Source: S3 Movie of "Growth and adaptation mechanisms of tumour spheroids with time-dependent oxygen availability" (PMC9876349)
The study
The authors grow spheroids of human melanoma cell lines in constant or switched oxygen, and combine imaging with mathematical models to study how overall size and internal structure respond.

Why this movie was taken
It belongs to live re-oxygenation experiments repeated for all the cell lines. A WM164 spheroid (seeded at 5000 cells per well on non-adherent agarose) was grown in 2% oxygen, then moved 2.5 days after seeding to a standard incubator (21% oxygen). Single panel, brightfield only, IncuCyte S3, 10x objective; the cells carry a FUCCI cell cycle reporter, but no fluorescence is shown. The caption identifies the dark central region at the start as the necrotic core. Images were taken hourly for three days; the printed clock runs from 0d 0h to 3d 0h, apparently counted from re-oxygenation. Half of the medium was scheduled for replacement on day 3 after seeding. Scale bar 400 µm; field 1.75 x 1.29 mm.

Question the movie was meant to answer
What happens to the size, outline and internal appearance of a WM164 spheroid after it is returned to 21% oxygen?

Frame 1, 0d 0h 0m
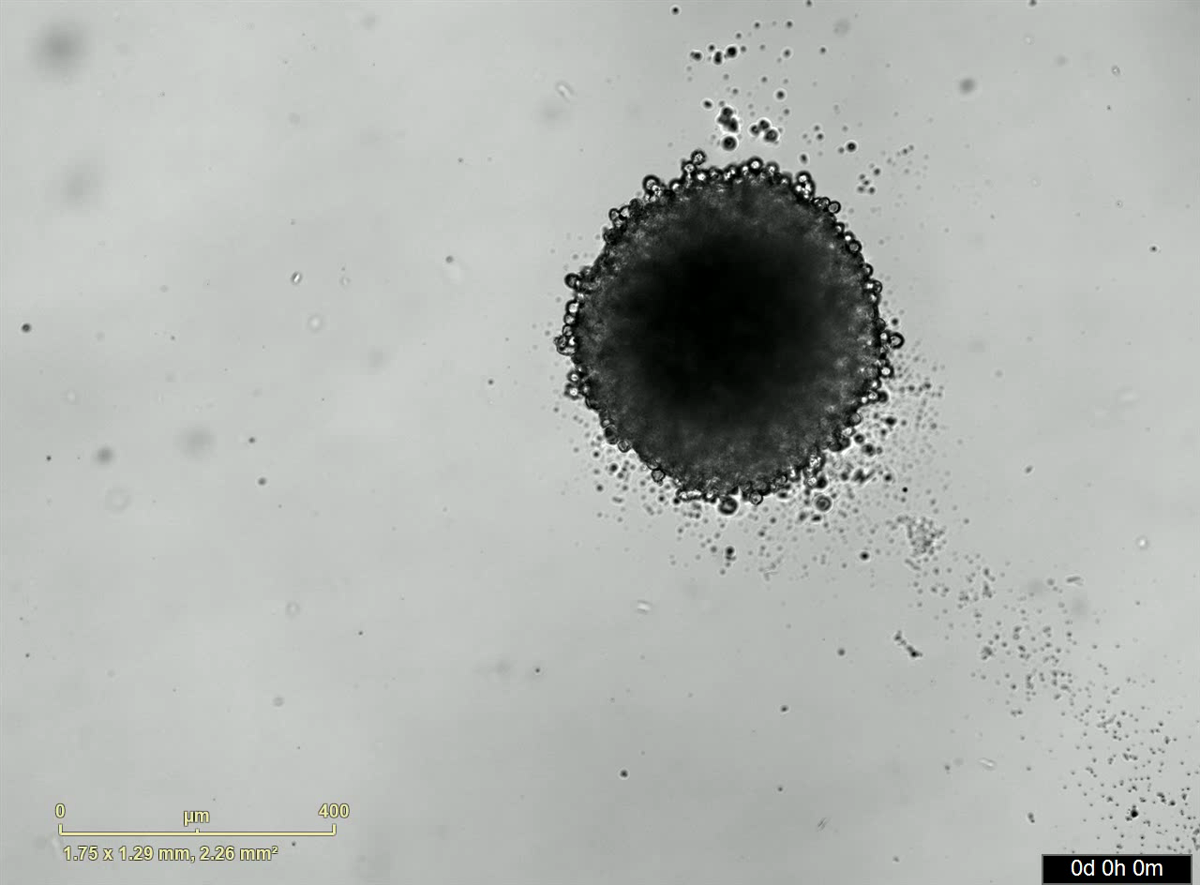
The melanoma cells have assembled into a single compact spheroid, roughly 460–490 µm across, held together by cell–cell adhesion because the agarose offers them nothing to attach to. With no vessels, every cell depends on oxygen and nutrients diffusing in from the medium while the cells outside it consume them. In spheroids generally, this leaves cycling cells at the rim, arrested cells deeper in and, where supply fails, a necrotic core. At 2% oxygen the gradient starts low, so cells die closer to the surface than they would at 21%.

That is the state here: a broad, nearly opaque centre, identified by the authors as necrotic core, grades into a paler, granular rim presumably made of living cells. Brightfield darkness also rises with thickness, so the core's true boundary cannot be read from this image. Rounded cells bead the surface, loosely attached; they could be dividing, weakly adherent or dying. The small particles scattered outside are probably shed cells and fragments of dead ones.

Return to 21% oxygen should let oxygen penetrate deeper within minutes to hours, whereas growth and clearance of dead material take days. The test is whether the rim thickens, the core lightens and the spheroid expands, holds its size or loosens.

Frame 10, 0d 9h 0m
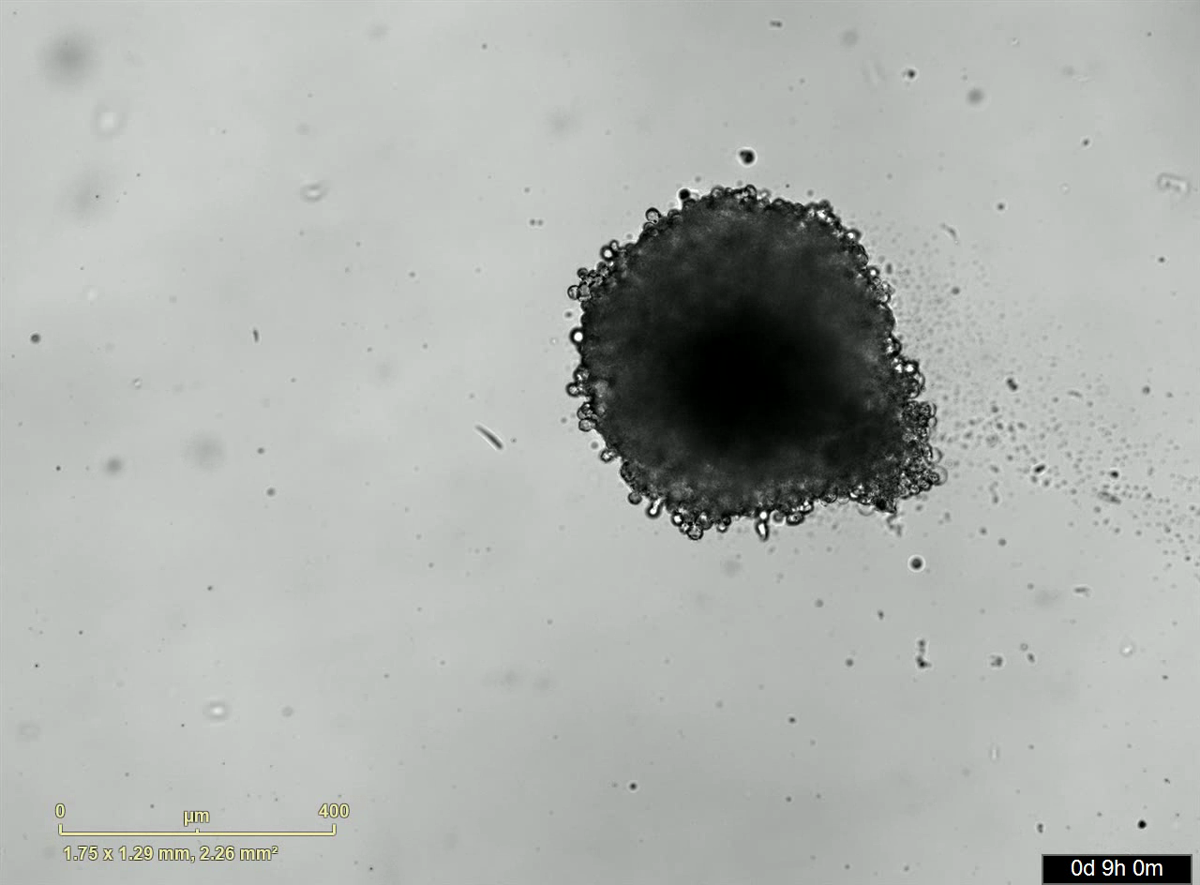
For about eight hours the spheroid keeps its near-circular outline and widens only slightly, by roughly 10–15 µm (2–4%). If better oxygen has restarted growth, its effect is still small, and cells loosening at the beaded rim could account for much of it. Then, within the last hour, it bulges on one side: a granular mass of small rounded cells or cell remnants pushes about 50 µm or more beyond the rim. Cell division cannot build that in an hour, so existing material must have moved.

The opaque centre narrows and becomes off-centre, extending toward the bulge, while the opposite side is paler. Together these suggest that the living rim has given way locally and soft, poorly adhesive core material is being squeezed out, perhaps by tension in the surrounding cohesive cells. That is an inference: brightfield cannot tell dead from living cells here, and a loosened patch of rim, or a spheroid that rolled to reveal an existing protrusion, could look similar. If core is escaping, the dark centre should keep emptying toward this side.

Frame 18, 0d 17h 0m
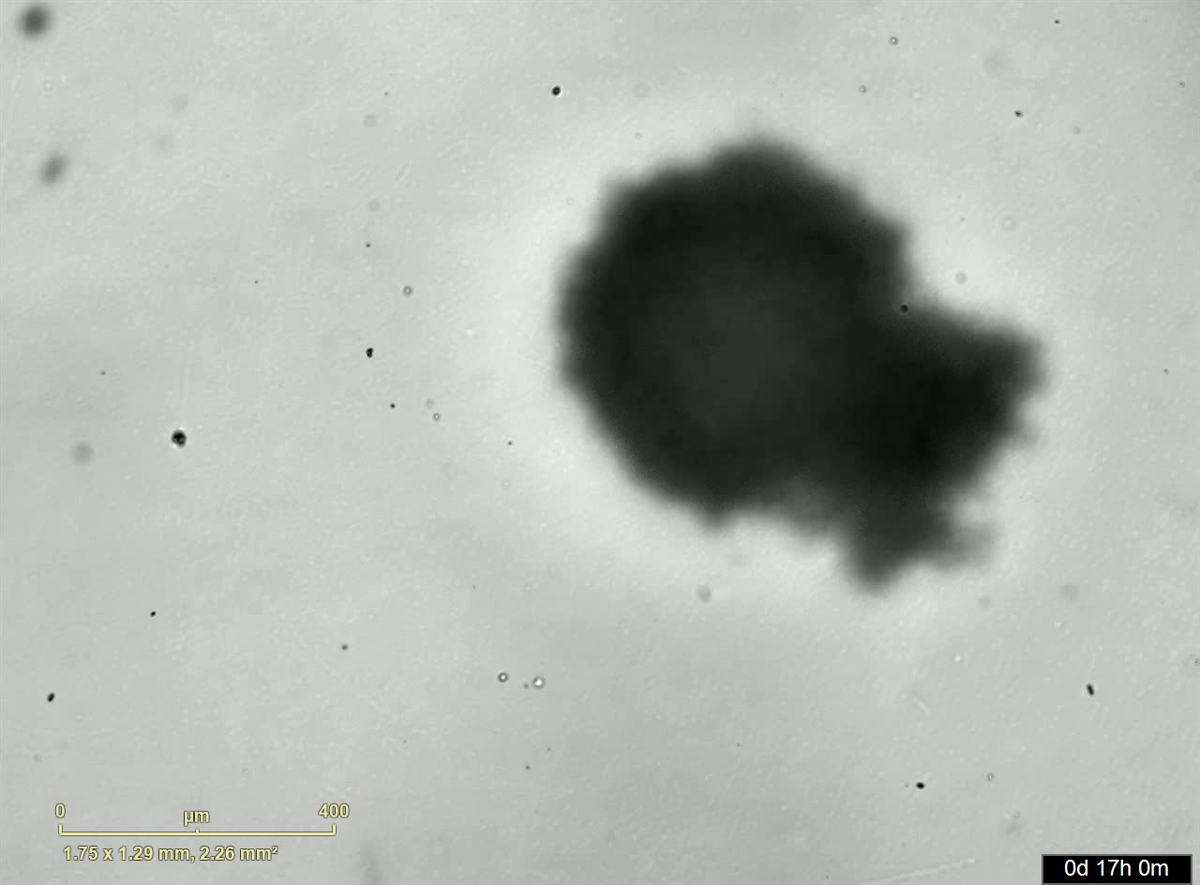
The spheroid is most likely expelling its core through one breach in the rim. The granular mass lengthens quickly until about 12 h, reaching roughly 200 µm beyond the rim. It then nearly stalls, its edge fraying into small clumps. Meanwhile the opaque centre pales and shrinks, with a second dark zone at the neck where material overlaps. This fits the predicted emptying and weakens the rolling and loosened-rim explanations.

The rest of the rim stays cohesive, and the main body keeps a diameter near 470 µm, so the larger outline reflects displaced material rather than growth. Living cells probably squeeze out weakly adhesive debris until internal pressure is relieved, though whether re-oxygenation triggered this is unknown. Onset precedes the scheduled medium change (nominally around 12 h), making handling a less likely cause. Some expelled cells may be alive.

At 17 h the spheroid is out of focus, so its darker edge and paler centre are not biological changes.

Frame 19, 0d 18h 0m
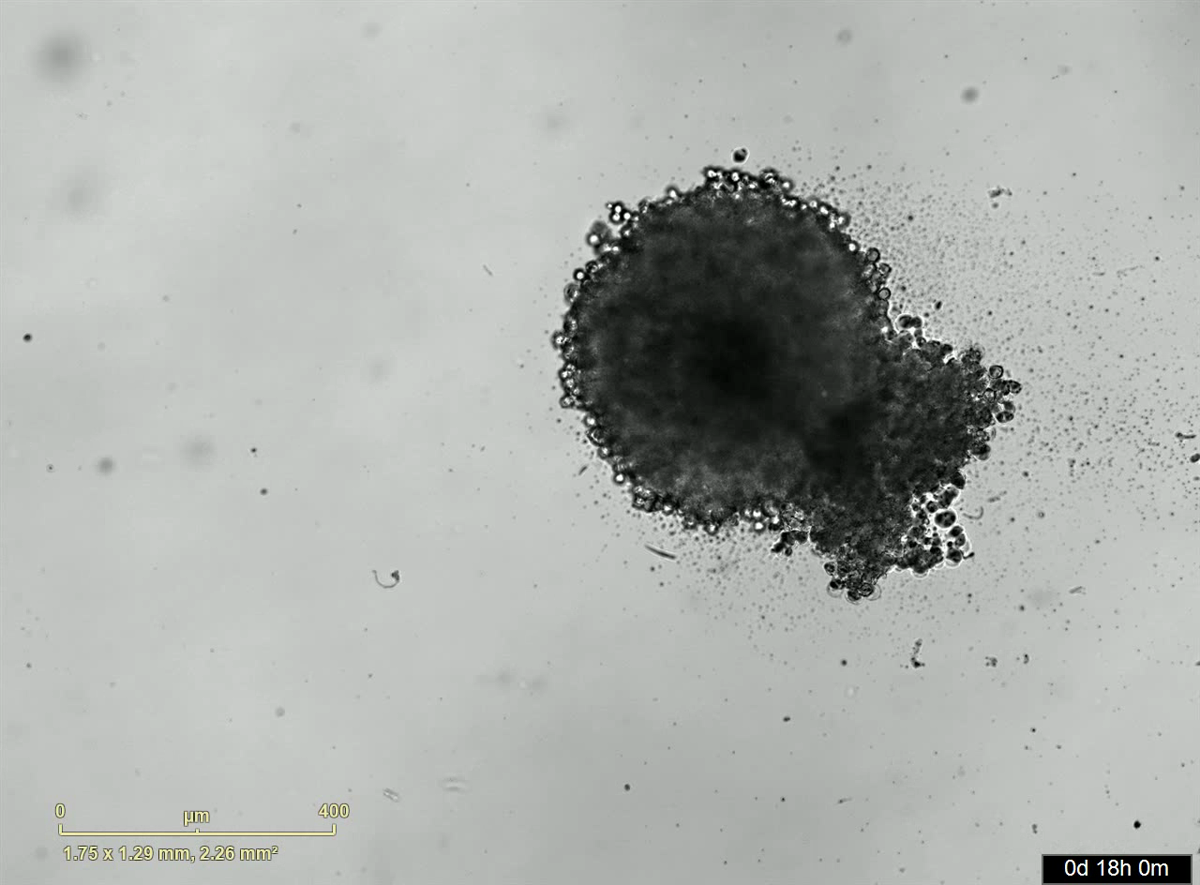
The expulsion has essentially paused: back in focus, the granular mass still reaches just under 200 µm beyond the rim, and the main body remains a cohesive ball of roughly 480–510 µm, about 20 µm wider than when the breach opened although it has lost core. A compact dark centre is still present, with the second dark zone at the neck. The core has therefore probably emptied only in part, although thickness alone also darkens the middle.

The expelled mass now resolves into dark, grainy, loosely packed rounded bodies with gaps between them, a few apparently swollen, whereas many rounded cells along the intact rim are refractile. This contrast suggests dying or dead cells that have lost adhesion, but brightfield cannot confirm it, and height in the focal plane contributes.

Particles of a few micrometres, much smaller than cells, lie mostly on the expulsion side, where they have roughly doubled in number since the breach opened. They are probably fragments shed from core material, which supports the breach explanation, although some were already there before it and fluid movement could have spread them.

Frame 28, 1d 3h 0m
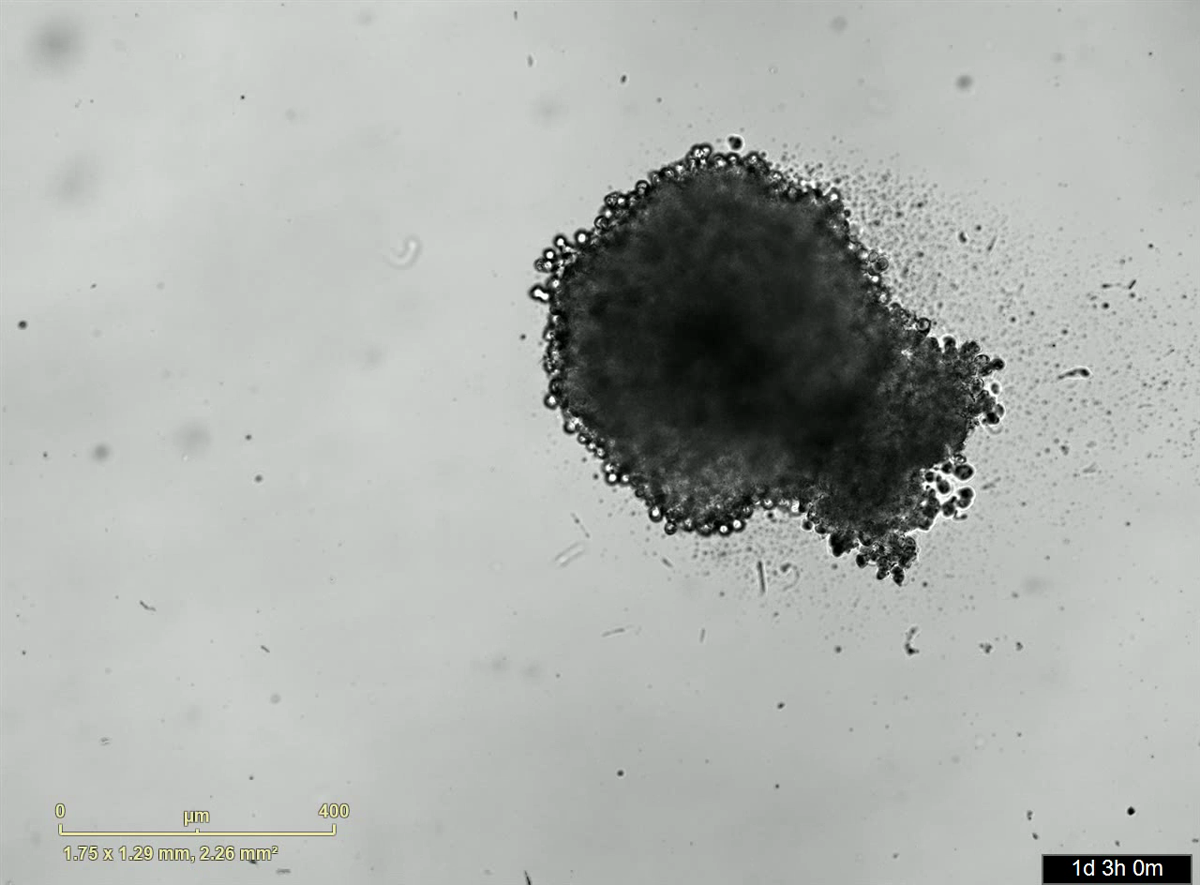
The main body continues to widen slowly while the expelled mass stops advancing and draws in slightly, so this modest expansion is not displaced core material. The cohesive part gains only about 10–20 µm (2–4%), reaching roughly 500–540 µm, with little change until about 23 h and most of the gain after that. Meanwhile the expelled mass's far edge retreats by some 10–20 µm relative to the rim and its lower lobe narrows.

Renewed proliferation in a better-oxygenated rim could contribute, but so small a gain over nine hours might also come from loosening or spreading, especially as loose rounded cells pile up on the flank opposite the breach. The hidden FUCCI signal would be needed to separate these.

The body looks slightly darker and more evenly opaque, so the core is not visibly emptying further. A thicker layer of living cells would darken it too, so this need not mean more necrosis. Shrinkage of the expelled mass probably reflects settling, or traction from neighbouring living cells; re-absorption is not shown.

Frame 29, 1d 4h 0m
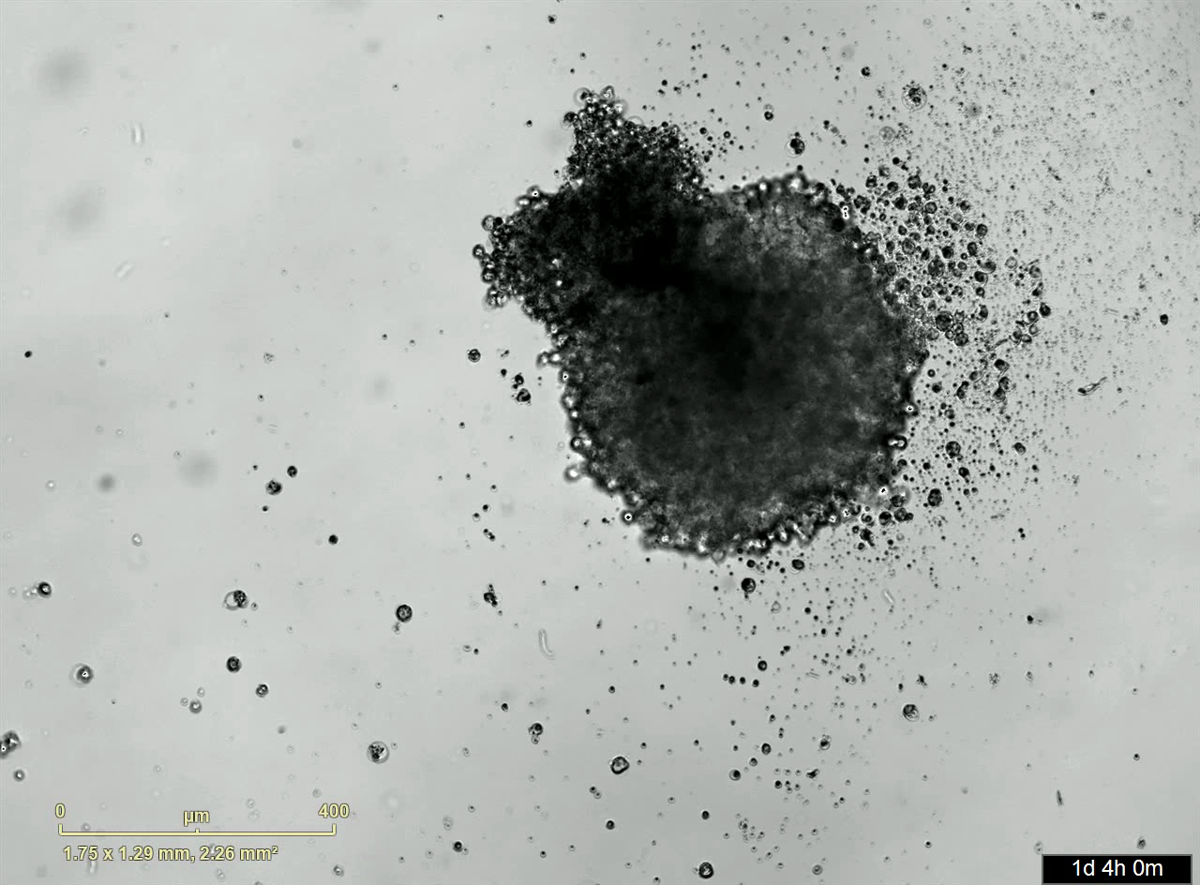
The spheroid has been swung round bodily, with the expelled mass now on the opposite side of the main body. Both its lobes are still recognisable and reach about 140–190 µm beyond the rim, so this is roughly a half turn or tumble, not a second breach. Its attachment has survived, which shows that the neck still holds, probably through remaining cell adhesion or entangled debris.

More than a hundred additional cell-sized, dark, grainy bodies now lie loose, some beside the rim near where the mass used to rest and others scattered across the well. They probably broke off the poorly adhesive expelled material; the cohesive rim stayed largely intact. So much movement within an hour points to handling rather than active migration: the field of view has also shifted by tens of micrometres, and in the paper's companion movie a WM983b spheroid swings round at the same clock hour. A medium change is the likely occasion, though later than its nominal time.

The main body measures about 530–550 µm, in keeping with the earlier slow enlargement. Its paler, more textured periphery and darker neck may reflect the new viewing angle, so they are not evidence of core clearance.

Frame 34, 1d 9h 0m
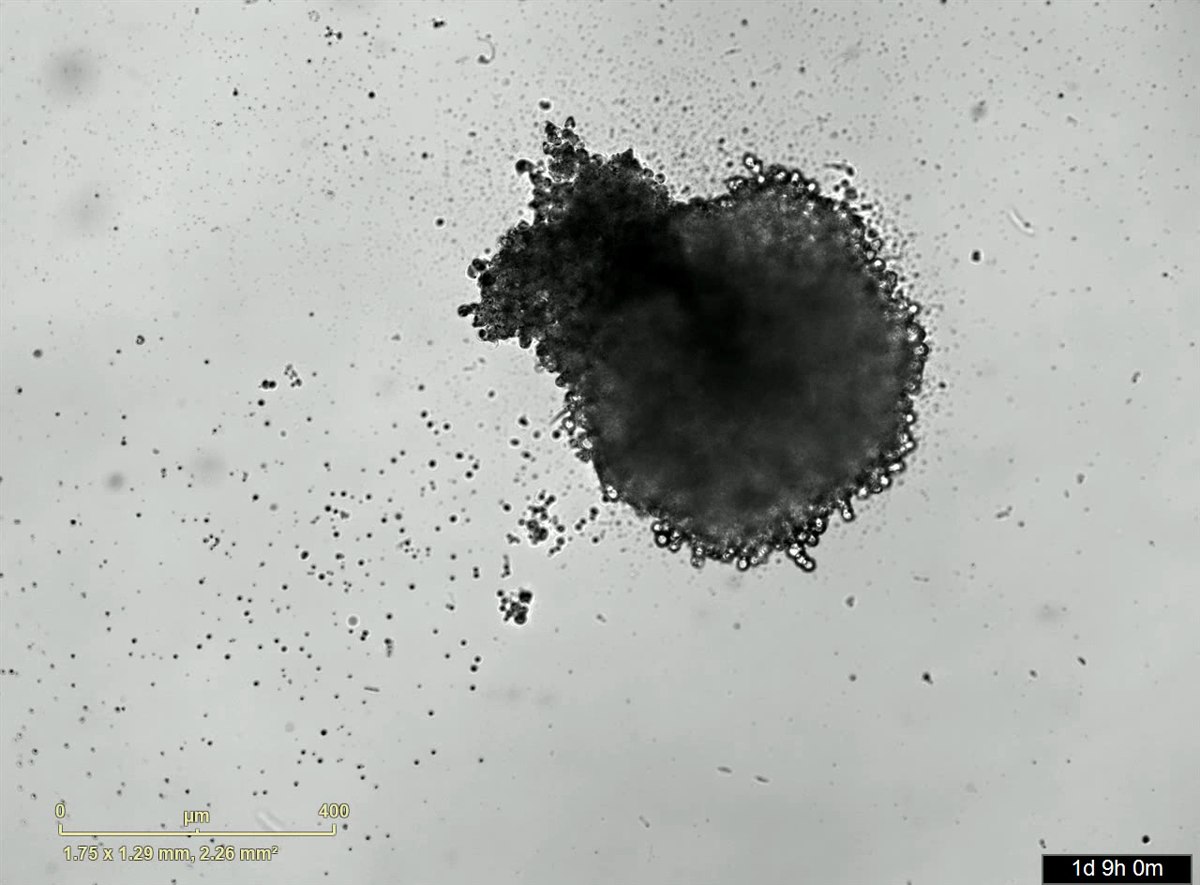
The spheroid settles after the disturbance: the cohesive body and expelled mass stay joined, with little further turning, and the core does not visibly empty further. Most of the debris is rearranged within the first hour or two, when many loose bodies beside the rim disappear or drift away and others collect off the opposite flank, where two small clumps then persist. Such rapid shifts followed by quiet favour residual fluid movement over continuing release from the spheroid.

The expelled mass draws together slightly, its two lobes less distinct and its fringe frayed into small spikes. Sticky debris may be consolidating, or any surviving cells pulling on their neighbours.

The main body measures roughly 510–580 µm depending on axis. Any gain is small and includes rounded, refractile cells projecting from the rim in short chains. These could be dividing or weakly attached cells, so better-oxygenated proliferation remains plausible but unproven. The smoother interior mainly reflects a shifted focal plane.

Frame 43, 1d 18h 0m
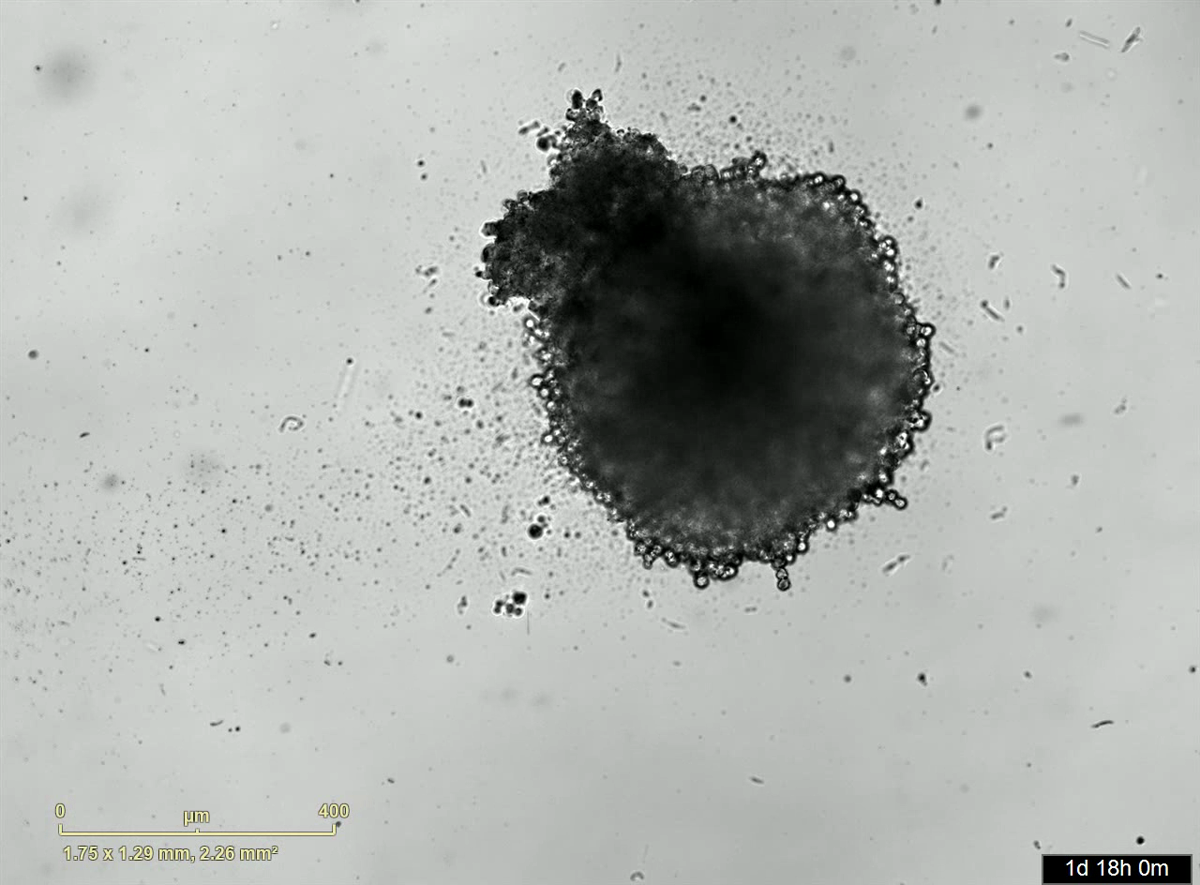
The cohesive body keeps enlarging while the expelled mass becomes more compact, so growth and core displacement now run separately. The body measures roughly 560–590 µm and gains most on the flank beside the breach. That flank fills out gradually, and refractile rounded cells now line it up to the neck. This could mark living rim closing around the breach, although the spheroid also turns by about 10° in the last two hours, which may bring different rim into view.

Slow outward growth with the bordering cells still attached makes renewed proliferation more plausible, but cell enlargement or loosening remain possible without FUCCI.

The centre reverses its earlier paling: the opaque zone darkens and broadens gradually, back to about its width before the breach. Thicker living tissue could deepen it, but dead material beginning to build up again would look the same.

The expelled mass projects less, partly because the body has grown up beside it; compaction or loss of dead material may add to this. Many cell-sized bodies beyond the rim disappear early, leaving finer particles, which suggests drift or breakdown.

